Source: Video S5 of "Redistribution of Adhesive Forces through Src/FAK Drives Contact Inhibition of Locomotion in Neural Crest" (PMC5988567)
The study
The authors use Xenopus laevis cranial neural crest cells, cultured outside the embryo, to study contact inhibition of locomotion, the change in a migrating cell's movement after it collides with another cell. They examine adhesions, physical forces and the kinases Src and FAK.

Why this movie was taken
It is a collision assay testing Src and FAK. Dissociated cells on fibronectin-coated dishes are filmed in three panels side by side: control (left), PF-573228, a FAK inhibitor, 2 µM for culture assays (middle), and SU6656, a Src inhibitor, 5 µM (right). Green is membrane GFP, red is nuclear RFP, and grey is brightfield. Cell tracks are overlaid in blue and red. Wide-field microscope, 20x objective, one frame every 3 min. The printed clock starts at -00:15, apparently hours:minutes; time 0 is set to the collision in every panel. The file may repeat or return to its first frame, as the last usable frame carries the same clock. A scale bar is drawn in each panel, but its length is not stated for the movie.

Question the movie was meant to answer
How do pairs of cells behave before, during and after a collision, and does this differ between the three conditions?

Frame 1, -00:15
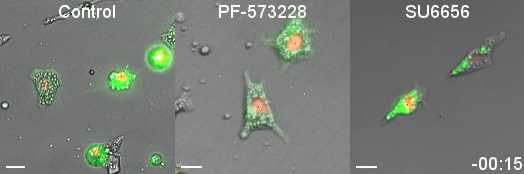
Cranial neural crest cells crawl over fibronectin by extending lamellipodia and filopodia at the front, gripping through integrin adhesions and releasing those adhesions as the body advances. In other work on these cells, N-cadherin engaged at a contact suppresses Rac and protrusion there and favours protrusion at the free edge (PMC2913244); each cell then repolarises and leaves. Src and FAK promote turnover of integrin adhesions in other cells (PMC2653743), so inhibiting either tests whether remodelling of matrix adhesions near the contact is needed for cells to part.

Fifteen minutes before collision, each pair is still separate, with clear substrate between the cell bodies. The control partners are probably the spread, granular cell and the compact, strongly membrane-GFP-labelled cell facing it, whose faint halo may be a thin lamella or out-of-focus light from a tall, poorly spread body. The granules are probably yolk platelets, the embryonic food store. The rounded, bright bystanders are poorly spread and may be dying, dividing or not yet attached; one sits against a spread granular cell that carries no visible membrane GFP.

With FAK inhibited, both cells still spread and protrude; the lower one stretches a tapered process toward its neighbour. With Src inhibited, both are elongated, and the lower cell has a thin lamella facing the other. Adhesion and protrusion therefore persist under both drugs, but one frame cannot show speed or direction.

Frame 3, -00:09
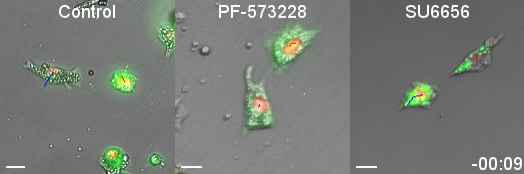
In all three conditions the cells are still closing on each other, and one partner does most of the travelling in the control and Src-inhibited pairs. The control cell first splits its protrusion into two opposing lamellae while its rear shortens, then stretches along the axis toward its partner, its nucleus following. Probably Rac-driven actin protrusion was competing between two fronts. The tracks confirm the control pair; the compact partner's nucleus shifts while its body barely moves.

With Src inhibited, the lower cell advances on its neighbour, drawing its rear into a broader body and leaving a thin tail. With FAK inhibited, the lower cell withdraws both rear processes, though its nucleus hardly moves, while its front process persists and the upper cell edges closer. Rear release is therefore still possible under either drug, presumably through myosin contraction and residual adhesion turnover. No pair has clearly touched, so separation remains untested.

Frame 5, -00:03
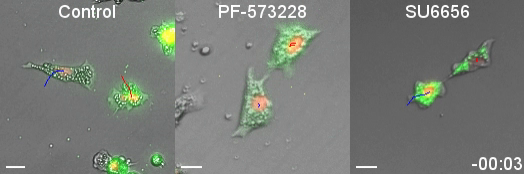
The inhibited cells now reach, or nearly reach, one another with thin protrusions before their bodies meet, so first touch is probably lamella or filopodium against lamella. With FAK inhibited, the lower cell's front corner and a process from the upper cell converge into a fine bridge, while both nuclei stay almost still. The lower cell also extends a new process at its opposite end, so it is pulling out along the pair's axis rather than travelling. With Src inhibited, the lower cell retracts its tail, spreads a broad lamella and brings it up to, or nearly up to, its neighbour's tapered tip.

The control pair remains apart. The left cell keeps advancing behind a wide front, its rear drawn into a tail. Its compact partner flattens, exposing lamellae and yolk granules, and its nucleus travels at least as far as the left cell's, mostly sideways and away, so the two nuclei come no closer; only then does it extend a lamella toward the left cell. That partner is therefore motile, not a passive target. Adhesion strength cannot be judged from these outlines.

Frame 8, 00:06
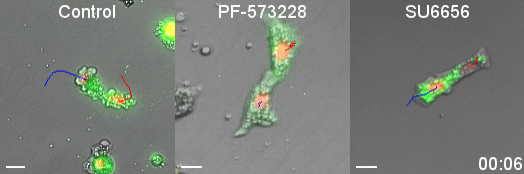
Collision now occurs in all three pairs, and the control cells respond most sharply. The left control cell meets its partner in a surge: between -00:03 and 00:00 its long tail retracts and its nucleus jumps forward by about one scale-bar length, probably as rear adhesions release. It then nearly stops. It is already contracted and blebbing in the first frame of contact, and by 00:06 both cells have lost their broad lamellae and bleb, most prominently at the left cell's nuclear end. Its partner also withdraws a side process, leaving a fragment on the substrate, and its nucleus edges toward the contact. They have stalled, not parted. Blebbing probably reflects myosin-driven cortical pressure as matrix grip weakens. N-cadherin engagement could trigger it, but so could the abrupt rear retraction, and nearby rounded cells bleb too.

With FAK inhibited, the fine bridge shortens and thickens into a broad junction, and the upper nucleus moves toward the contact, as if contraction were drawing the bodies together. With Src inhibited, the cells join in one elongated unit, both nuclei shifting inward. These pairs stay spread, without obvious blebs, and keep processes or lamellae at their free ends, suggesting substrate grip persists. Whether any pair separates remains open.

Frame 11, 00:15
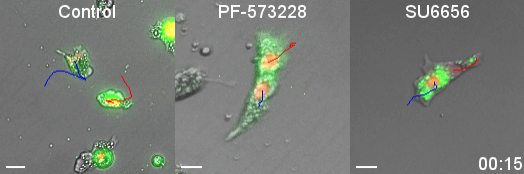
Contact inhibition now runs to completion in the control pair: contact persists for several minutes, then breaks between 00:12 and 00:15. The left cell reverses first, its nucleus turning back while spiky protrusions form at its free end. Its partner stays stretched across the junction, its nucleus drifting toward the contact until 00:12. As the junction fails, that stretched end shortens abruptly and the nucleus edges back. Such recoil suggests tension built up across the cell-cell adhesion before it failed, as does a companion movie in which joined cells recoil when their contact is cut. The parting is so far driven mainly by the left cell. Its recovery of protrusions weakens the idea that its blebbing was just ill health.

Both inhibited pairs do the opposite. With FAK inhibited, the nuclei keep converging, the distance between them falling by almost half in nine minutes, as the junction broadens and membrane-GFP brightens there, probably from overlapping or thicker membrane. With Src inhibited, the upper nucleus moves inward as its free end thins to a tail, and a side protrusion grows beside the junction; its owner is unclear because the cells overlap. These cells still contract and protrude, so they probably fail to redirect adhesion and traction away from the contact.

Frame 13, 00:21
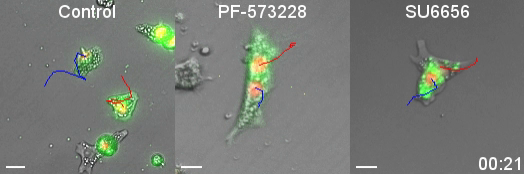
Both control cells are now leaving, so the separation no longer depends mainly on one of them. The partner's nucleus moves farther from the former contact as a rounded bulge forms at its far side. By 00:21 that cell has flattened into a triangle with a broad lamella there, as expected if Rac-driven protrusion and new integrin adhesions rebuild a front away from the collision. The left cell first carries its nucleus farther away, then turns sideways, replacing its spikes with a smoother, broader edge. Its new direction is therefore not a simple reversal.

With FAK inhibited, the nuclei still edge closer and the junction holds, although the lower cell opens a small side lamella near its tail. With Src inhibited, the upper nucleus keeps moving inward while the side protrusion lengthens into a forked process beside the junction. It could be the lower cell's, or a new front of the upper cell. Protrusion persists in both pairs without producing separation, probably because traction is not redirected away from the contact.

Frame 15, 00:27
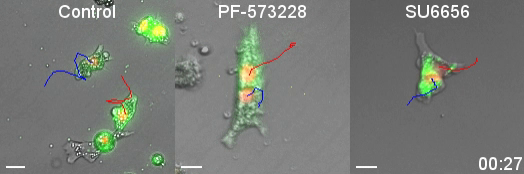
The control cells stay apart, but only the partner is still leaving directionally. It drops its broad triangular lamella, elongates, and carries its nucleus away from the old contact until its front reaches, or nearly reaches, a bystander: a spread, crawling cell without visible membrane GFP that carries a rounded GFP-labelled cell and trails a thin process beside it. A second encounter may therefore follow. The crawling bystander already has its broad lamella on the far side. The left cell contracts into a waisted, blebby shape and its nucleus drifts sideways and slightly back, so its polarity is unstable: contact inhibition released it without fixing a lasting direction.

With FAK inhibited, the nuclei draw only slightly closer and now shift together, sideways and toward the lower cell's free end. That cell spreads its side lamella there, then the edge hollows to leave two prongs, while the upper cell's far end stays extended and narrows. The lower cell is probably pulling away from the contact, yet the junction holds and its neighbour follows or is towed. Traction is therefore not wholly misdirected, as I suggested; it may be too weak to break the junction.

With Src inhibited, the forked process loses a branch, but the nuclei barely move: protrusion is being remodelled without translocation.

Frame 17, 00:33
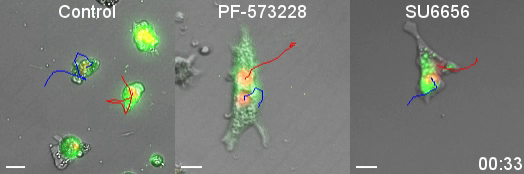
The control partner apparently turns away from a second contact, this time with the crawling bystander that carries the rounded cell. Its tip had met, or nearly met, that pair beside the trailing process; within three minutes it has let go, drawn itself in and reversed its nucleus, which moves back by about a scale-bar length in six minutes. By 00:33 it has a broad bulge leading away and a tapered rear. The bystander leaves too: its unlabelled lamella, already on the far side before the encounter, enlarges, and then its body is hauled that way by about two bar lengths as the rear process gives out, leaving a thin remnant on the substrate. The rounded GFP-labelled cell moves with it, probably as passenger, so its travel says nothing about its own health. Because the bystander was already polarised away, its departure need not be contact inhibition; the partner's reversal fits it better, though spontaneous turning is possible. This encounter is briefer than the first, perhaps because so little membrane touched. The left cell extends and withdraws a thin process, still without stable polarity.

With FAK inhibited, the joined nuclei drift slowly toward the lower cell's free end as one prong lengthens: a tandem, not a separation. With Src inhibited, a process away from the junction lengthens and flares while the side tail shortens slightly, yet the nuclei barely move, so new protrusion still does not part the cells.

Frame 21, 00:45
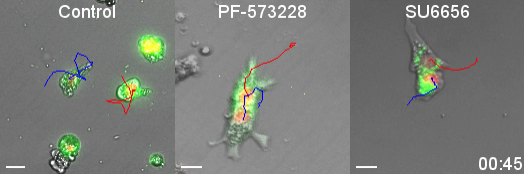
The control cells stay separated, and their behaviour now diverges. The left cell streams granular cytoplasm and its nucleus away from the former partner, trailing a tapered tail on that side: renewed polarity, after the instability I noted. The partner barely translocates. A smooth, granule-free bulge shifts around its cortex over successive frames while yolk-filled cytoplasm is squeezed into a tail opposite. This resembles the circulating blebs of other amphibian embryonic cells, probably pressure-driven, so I was too quick to treat the bulge as a stable leading front.

With FAK inhibited, the tandem accelerates: both nuclei advance together toward the lower cell's free end, the upper cell's far end retracts, and new side processes form. Rear release and translocation thus remain possible while the junction holds.

With Src inhibited, the side tail withdraws and the upper nucleus shifts slightly toward the long outward process, while the lower nucleus hardly moves. The upper cell may be repolarising, but no gap opens between them.

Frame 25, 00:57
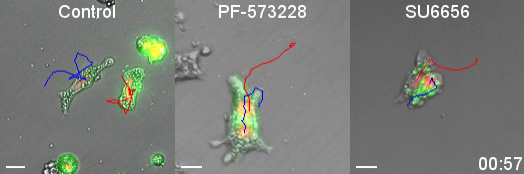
The control cells remain apart while each changes polarity again. The left cell re-extends its former tail toward its old partner's side as a long, bulb-tipped process, but also stretches the opposite end, leaving its nucleus between two competing fronts. The nucleus edges back toward the partner, and the process comes within about a scale-bar length of it, so the pair is no longer drawing apart. The partner resorbs its tail and replaces its shifting bulge with a flattened, bipolar shape spread at both ends, presumably as matrix grip is regained. A different bystander, a clump of at least two rounded cells with a granular one, sends a granular process toward the partner, then withdraws it, with no clear new contact.

With FAK inhibited, the tandem continues: both nuclei advance and the upper cell's rear retracts to a single stub, while the leading edge gains little ground. The pair compacts into its front with the junction intact.

With Src inhibited, the long outward process collapses, so the upper cell does not leave that way. Its nucleus instead turns and slides past the almost stationary lower nucleus, from its outer end to its flank, as a short process emerges ahead of it. The upper cell is probably repolarising across its partner, crawling around or over it, without parting.

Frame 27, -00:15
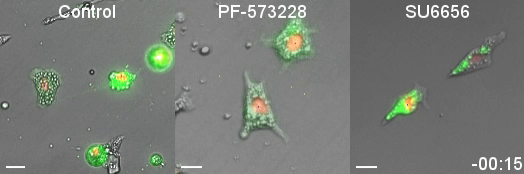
The pairs have not come apart and rewound: the movie restarts at its first frame, so the last biological step is 00:57 to 01:00. In those three minutes the control left cell stretches further between its two fronts, its partner stays bipolar and clear of it, and the rounded clump nearby blebs more heavily. The control nuclei are again about as close as they were during contact, so the cells have parted without dispersing.

With FAK inhibited, the upper cell bunches up around its nucleus, which hardly advances, brightening there and bulging at its side while its rear stub thins and lengthens slightly; the junction holds. With Src inhibited, the process near the upper nucleus lengthens and that nucleus slides toward it, yet the cells remain overlapped.

The restart shows the contrast: every pair began as separate cells, but by 01:00 only the control pair is separate again. Both drugs leave protrusion, retraction and nuclear movement intact, and in a companion movie single cells under either drug still travel, so separation itself seems to need Src and FAK, probably through remodelling of matrix adhesions and traction near the contact. One pair per condition cannot establish this, and neither adhesions nor forces were imaged here.

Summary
Neural crest cells crawl by protruding, gripping fibronectin through integrins and releasing their rears. In other work, N-cadherin contact suppresses protrusion locally and favours it at the free edge (PMC2913244), and the forces of the repolarised cells pull the junction apart (PMC4552721).

All three pairs start separate at -00:15, approach mainly through one partner's movement or by stretching processes, and are in contact by 00:00. The left control cell surges into contact as its tail retracts, then stalls; both cells lose their lamellae and bleb by 00:06, then part with a recoil between 00:12 and 00:15. By 00:21 both have protrusions away from the old contact. They stay apart to 01:00, but neither keeps a steady course, and by then their nuclei are again about as close as during contact.

With FAK inhibited, a fine bridge becomes a broad junction and the nuclei converge, mostly by 00:21. The joined pair then moves together toward the lower cell's free end, clearly by 00:45. With Src inhibited, the upper nucleus moves inward, then from 00:45 slides past the nearly stationary lower one as the cells compact into an overlapping pair. Processes grow and collapse, but no gap opens. Protrusion, retraction and nuclear movement therefore survive both treatments, while separation does not.

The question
Before collision, cells in every condition protrude and approach (-00:15). During contact, the control cells contract and bleb while the inhibited pairs stay spread (00:06). Afterward, the control pair separates by 00:15 and is clearly apart at 00:21 and 00:45, without dispersing far. The FAK-inhibited pair remains joined and travels in tandem. The Src-inhibited pair remains joined and travels little as a unit, although its upper cell moves across its partner.

The movie answers clearly for these pairs, but only partly for the conditions: there is one pair each, and filming ends at 01:00, so separation could be delayed rather than abolished. A general loss of motility is unlikely, since single cells under either drug travel in a companion movie. Failed remodelling of matrix adhesions is a plausible cause, but neither adhesions nor forces were imaged here.

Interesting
1. The control cells bleb on collision, and the partner later carries a shifting, granule-free bulge (around 00:45). Contact may raise cortical contractility or loosen matrix grip, or the left cell's sudden tail retraction may raise pressure. Confidence is moderate that these are blebs and low on cause, since bystanders bleb too. Test by imaging actin and myosin, with and without myosin inhibition or N-cadherin blockade.

2. The joined pairs differ: FAK-inhibited cells move in tandem, while one Src-inhibited cell slides past the other (00:45 to 01:00). The kinases may affect traction, polarity or junctions differently. Confidence is high for these pairs, low as a drug effect. Test with many pairs, confocal imaging, traction microscopy, and genetic loss or drug washout.

3. The control partner apparently turns away from a crawling bystander within minutes (00:27 to 00:33), faster than from its first partner. A small contact may need less force to break, or recent collision may prime the cell. Confidence is low: spontaneous turning is possible, and the bystander, which carried a rounded cell, was already polarised away. Test by measuring contact size and duration across first and repeat collisions.

